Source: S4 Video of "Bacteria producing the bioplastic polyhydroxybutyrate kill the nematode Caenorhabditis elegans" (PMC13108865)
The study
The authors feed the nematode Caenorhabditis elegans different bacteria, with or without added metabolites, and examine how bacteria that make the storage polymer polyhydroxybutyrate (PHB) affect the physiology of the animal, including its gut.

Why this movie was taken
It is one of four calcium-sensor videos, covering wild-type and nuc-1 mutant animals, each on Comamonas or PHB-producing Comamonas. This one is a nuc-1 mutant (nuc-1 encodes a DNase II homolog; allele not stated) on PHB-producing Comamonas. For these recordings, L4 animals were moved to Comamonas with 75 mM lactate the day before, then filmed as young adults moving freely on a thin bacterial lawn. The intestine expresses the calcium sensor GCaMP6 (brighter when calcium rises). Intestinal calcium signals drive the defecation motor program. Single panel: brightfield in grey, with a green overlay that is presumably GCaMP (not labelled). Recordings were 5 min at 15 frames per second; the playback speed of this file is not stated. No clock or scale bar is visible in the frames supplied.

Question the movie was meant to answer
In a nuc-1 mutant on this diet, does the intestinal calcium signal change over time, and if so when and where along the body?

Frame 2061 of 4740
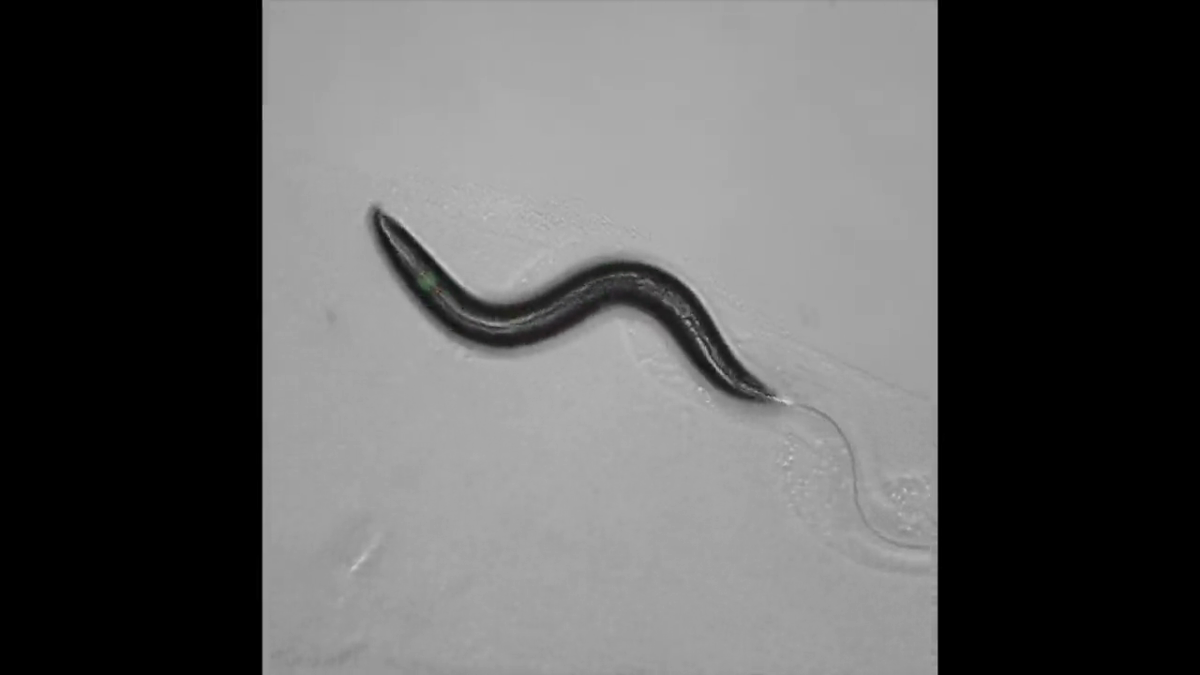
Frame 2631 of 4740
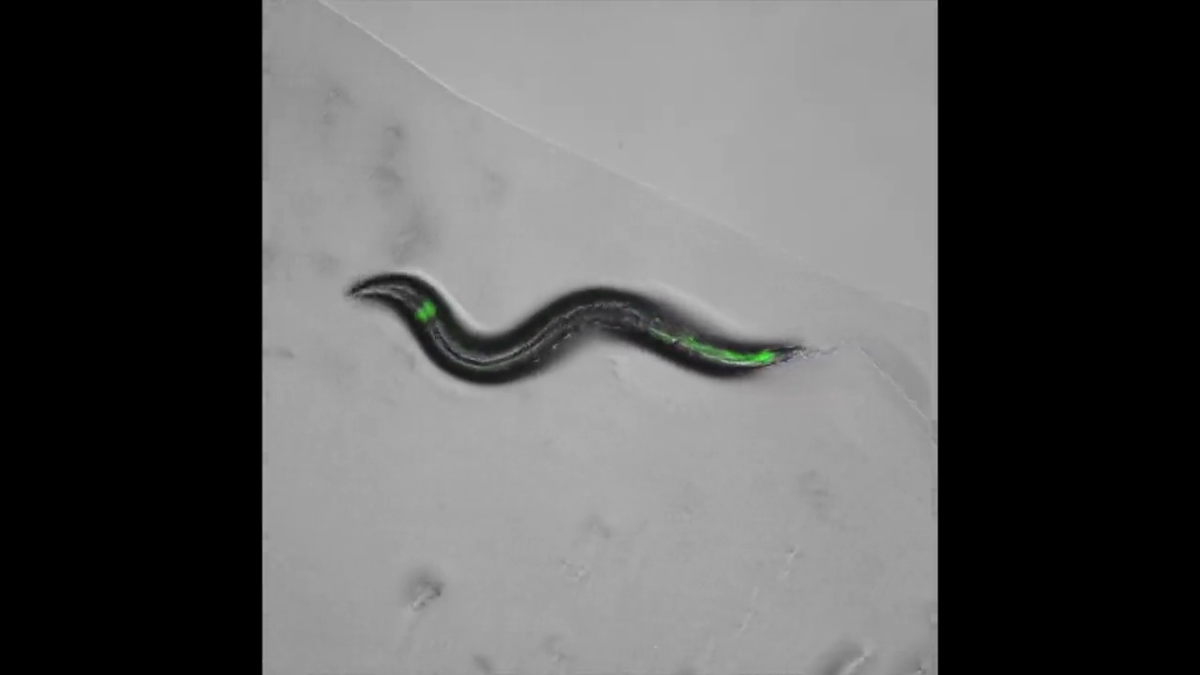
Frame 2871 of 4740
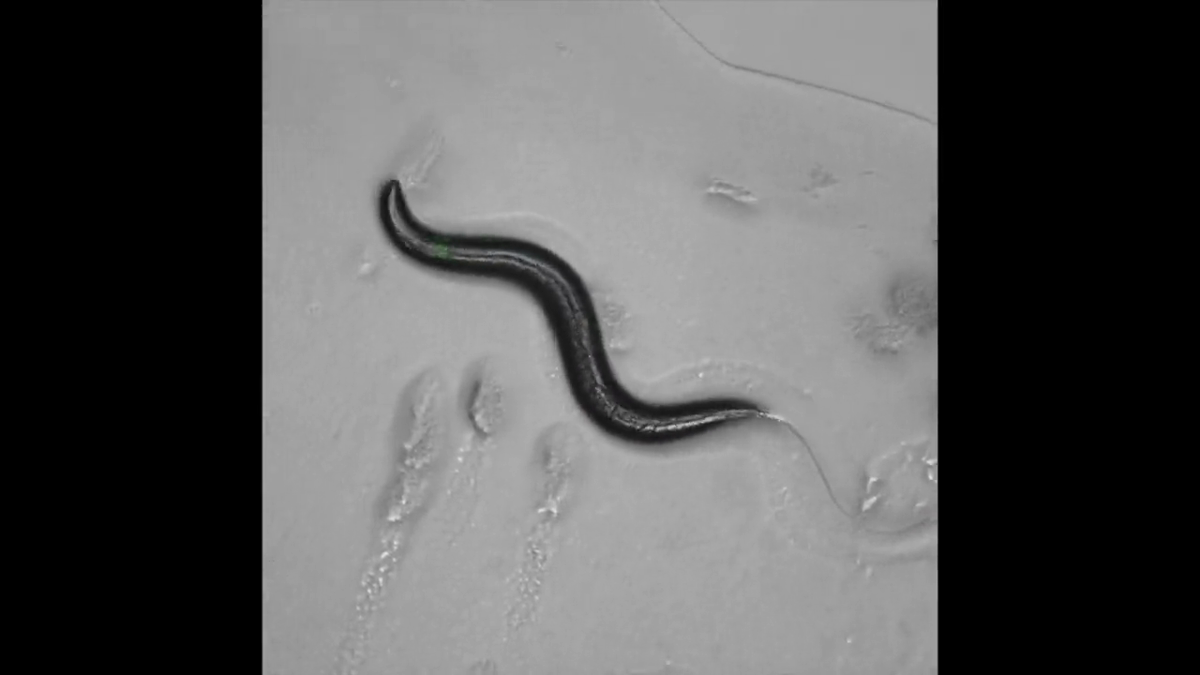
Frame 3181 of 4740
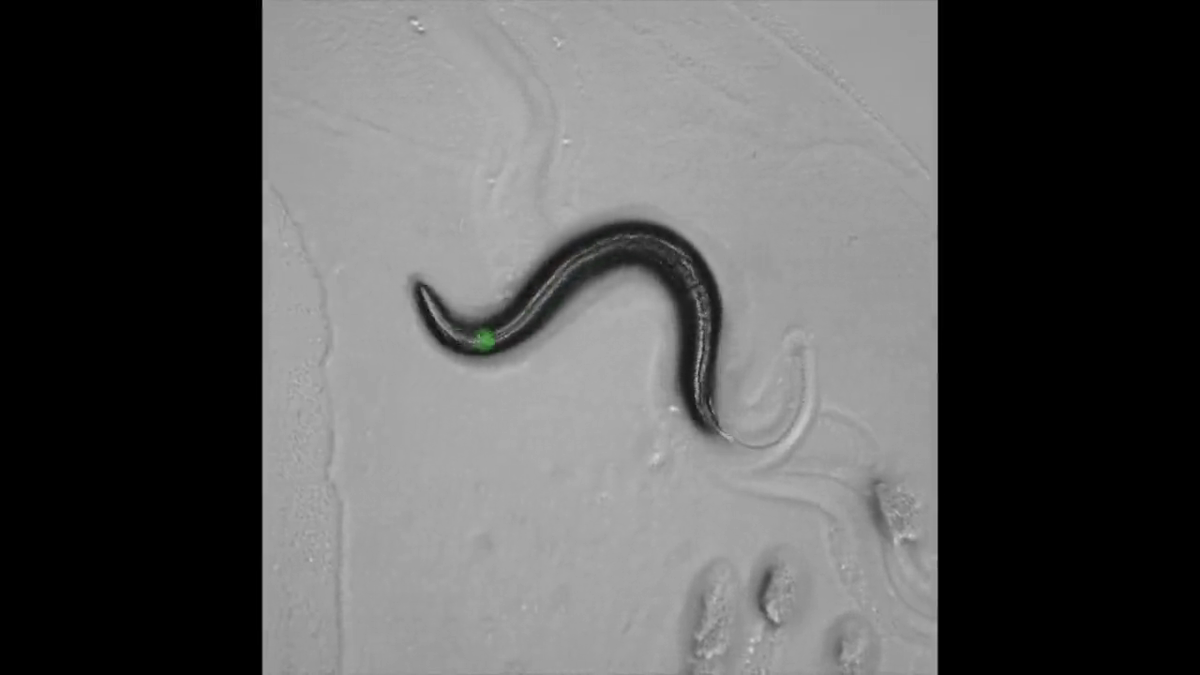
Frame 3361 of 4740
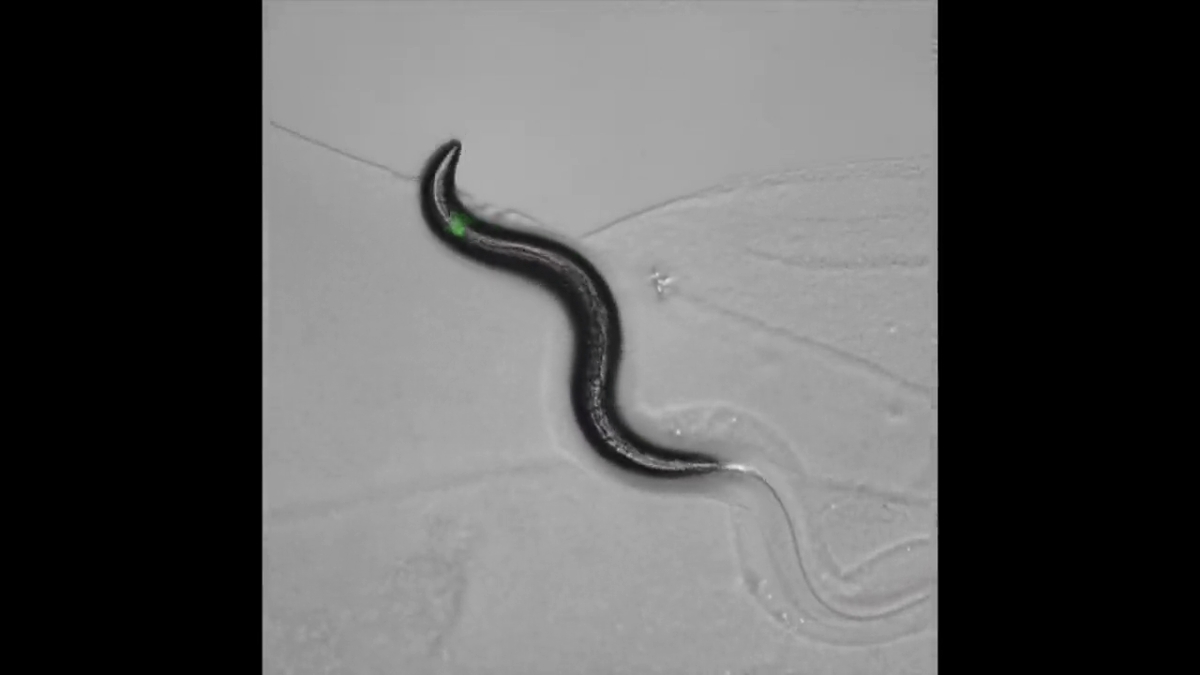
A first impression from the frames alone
The first ring steps up at the same time as, or about half a second before, the posterior gut is fully lit. Seen (notes on spikes 2, 4 and 5): the first ring leaves its ramp or plateau and brightens while the tail shows nothing or only a trace, and the posterior gut fills within about half a second to one second. Established: the wild-type wave usually starts in the posterior cells and reaches the front later. Inference: either the anterior cells are entrained or even leading here, or a posterior start lies below detection while the pre-loaded first ring crosses the display threshold at once. The second option is simpler, but the repetition makes the order worth measuring.

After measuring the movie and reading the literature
Front gut cells fire with, not after, tail
In one mutant worm, five of five calcium pulses brightened the frontmost gut cells at the same moment as the rear gut, or a fraction of a second earlier, though a hidden early start in the tail cannot be ruled out.

Two tests come first because they could not be run. Unclipped full-rate traces would decide whether the tail starts earlier than the overlay shows, and local ablation or uncaging would decide which end drives the other. Neither was possible here.

The worm gut fires a calcium pulse about once a minute to drive defecation. Other papers describe it as starting in the tail cells and running forward. In this nuc-1 mutant the frontmost gut ring brightens no later than the tail in five of five pulses. I straightened the worm in each decoded frame, 0.53 s apart. One frame before the tail brightens strongly, the ring has stepped up while the tail reads zero in three pulses and a trace in two. Half-rise times put the ring 0.11-0.55 s before the rear gut and 0.02-0.37 s before the tail tip. The tip lags are all shorter than one sample, so 'together, or slightly earlier' is the limit. The first pulse is weak evidence.

The first reader preferred a display explanation: a tail hidden below a hard floor. The floor is real and this rival stays open. Within the rear gut the tip is first in all five pulses, which suits it. Against it, the wild-type ring is equally visible beforehand yet clearly lags the tip in five of seven pulses, and is level in two. In the nuc-1 animal without PHB the tail is visible early, yet the ring reaches half-rise before the tip in five of six (four of five without a pulse with a faulty baseline), although the ring's long ramp inflates that lead. Raising the floor in those two movies reversed neither order, but cannot reveal what is hidden in this one. The supplementary kymograph I match to this animal shows a steep front at about one-second resolution.

I favour near-synchronous firing at both ends, at about 0.55.

Across conditions there is one animal each. Wild type drifts from a ring nearly a second late to level or about 0.3 s early relative to the rear gut, and wild type on PHB is two of four. These counts speak against crediting the order to nuc-1 or to PHB.

The source paper already calls anterior or posterior initiation typical and plots kymographs with a bright front ring. Altered wave origins are known in inx-16 and egl-8 mutants. What is left as new is a measured lag in four animals: a modest timing detail, worth one check in the full-rate data.

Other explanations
1. Hidden posterior start below the display floor, with a pre-loaded ring (the first reader's simpler option): about 0.3. For: tail exactly zero before 3/5 spikes and a hard clip; tip first within the rear gut 5/5. Against: the wild-type ring is also pre-loaded, yet clearly lags the tail tip in 5/7 spikes and is level in 2/7; floor test; matched kymograph. Not excluded.
2. First ring leads and triggers the rear gut: about 0.1. For: ring ahead 5/5. Against: lead under one sample to the tip; tail trace in the same frame in 2/5; the ring ramps for many seconds without triggering; no visible wave crossing the middle in this overlay. Causation untested.
3. Focus, bending or registration artefact: about 0.05. Against: same phase of all five spikes in different postures.
Separate question, whether nuc-1 changes the order: about 0.15. Ring-tip lag differs for S4 v S1 (p=0.0025) and S3 v S1 (p=0.0023), but these treat spikes of one animal as independent, so they do not test genotype. Against: wild type itself drifts from ring +0.91 s after posterior to -0.01, -0.37, -0.31 s in the last three spikes; S2 v S1 p=0.07; wild type on PHB is mixed. Diet as cause is less likely still, since S3 lacks PHB and shows the order.

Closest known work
Nearest: PMC13108865 (source, opened): same recordings, treats anterior or posterior initiation as typical and plots kymographs. Left as new: only the numerical ring-tail lag, in four animals.
PMC4657007 (opened): wave normally runs from posterior to anterior; inx-16 waves can be absent, misdirected or retarded; egl-8 waves sometimes start mid-gut or run rearward. Same kind of altered initiation, other genotypes; no nuc-1 in the passages read.
PMC9374441 (opened): posterior-to-anterior wave; imaged posterior cells.
PMC9120479 (opened): intestinal wave lasts seconds 'without well-defined temporal and spatial initiation and termination time points'; no first-ring lag in the passages read.
PMC13675006 (not opened, abstract only): first-ring cells are a distinct compartment.
Primary wave papers such as Teramoto and Iwasaki 2006 were met only as citations, so a published ring-tail lag could have been missed.

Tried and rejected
First full-resolution kymograph returned nothing; rerun at half resolution. S2 spikes after about 190 s were dropped, 4 of 8 kept, because ring signal or head-tail orientation was unreliable. The partial spike at the start of S3 was left out. S3 spike 4 and its flipped baseline are in the 6/6 count; without it 5/5. Mid-gut lags in this movie discarded: the signal looks like brightfield-edge noise travelling with body bends. 20% onset lags are unreliable because the ring is already ramping (one S3 spike gave none); they were negative in main 5/5 and, for ring against tip, positive in S1 7/7. Fig 6C row 4 rejected as this animal because spike spacing differs.

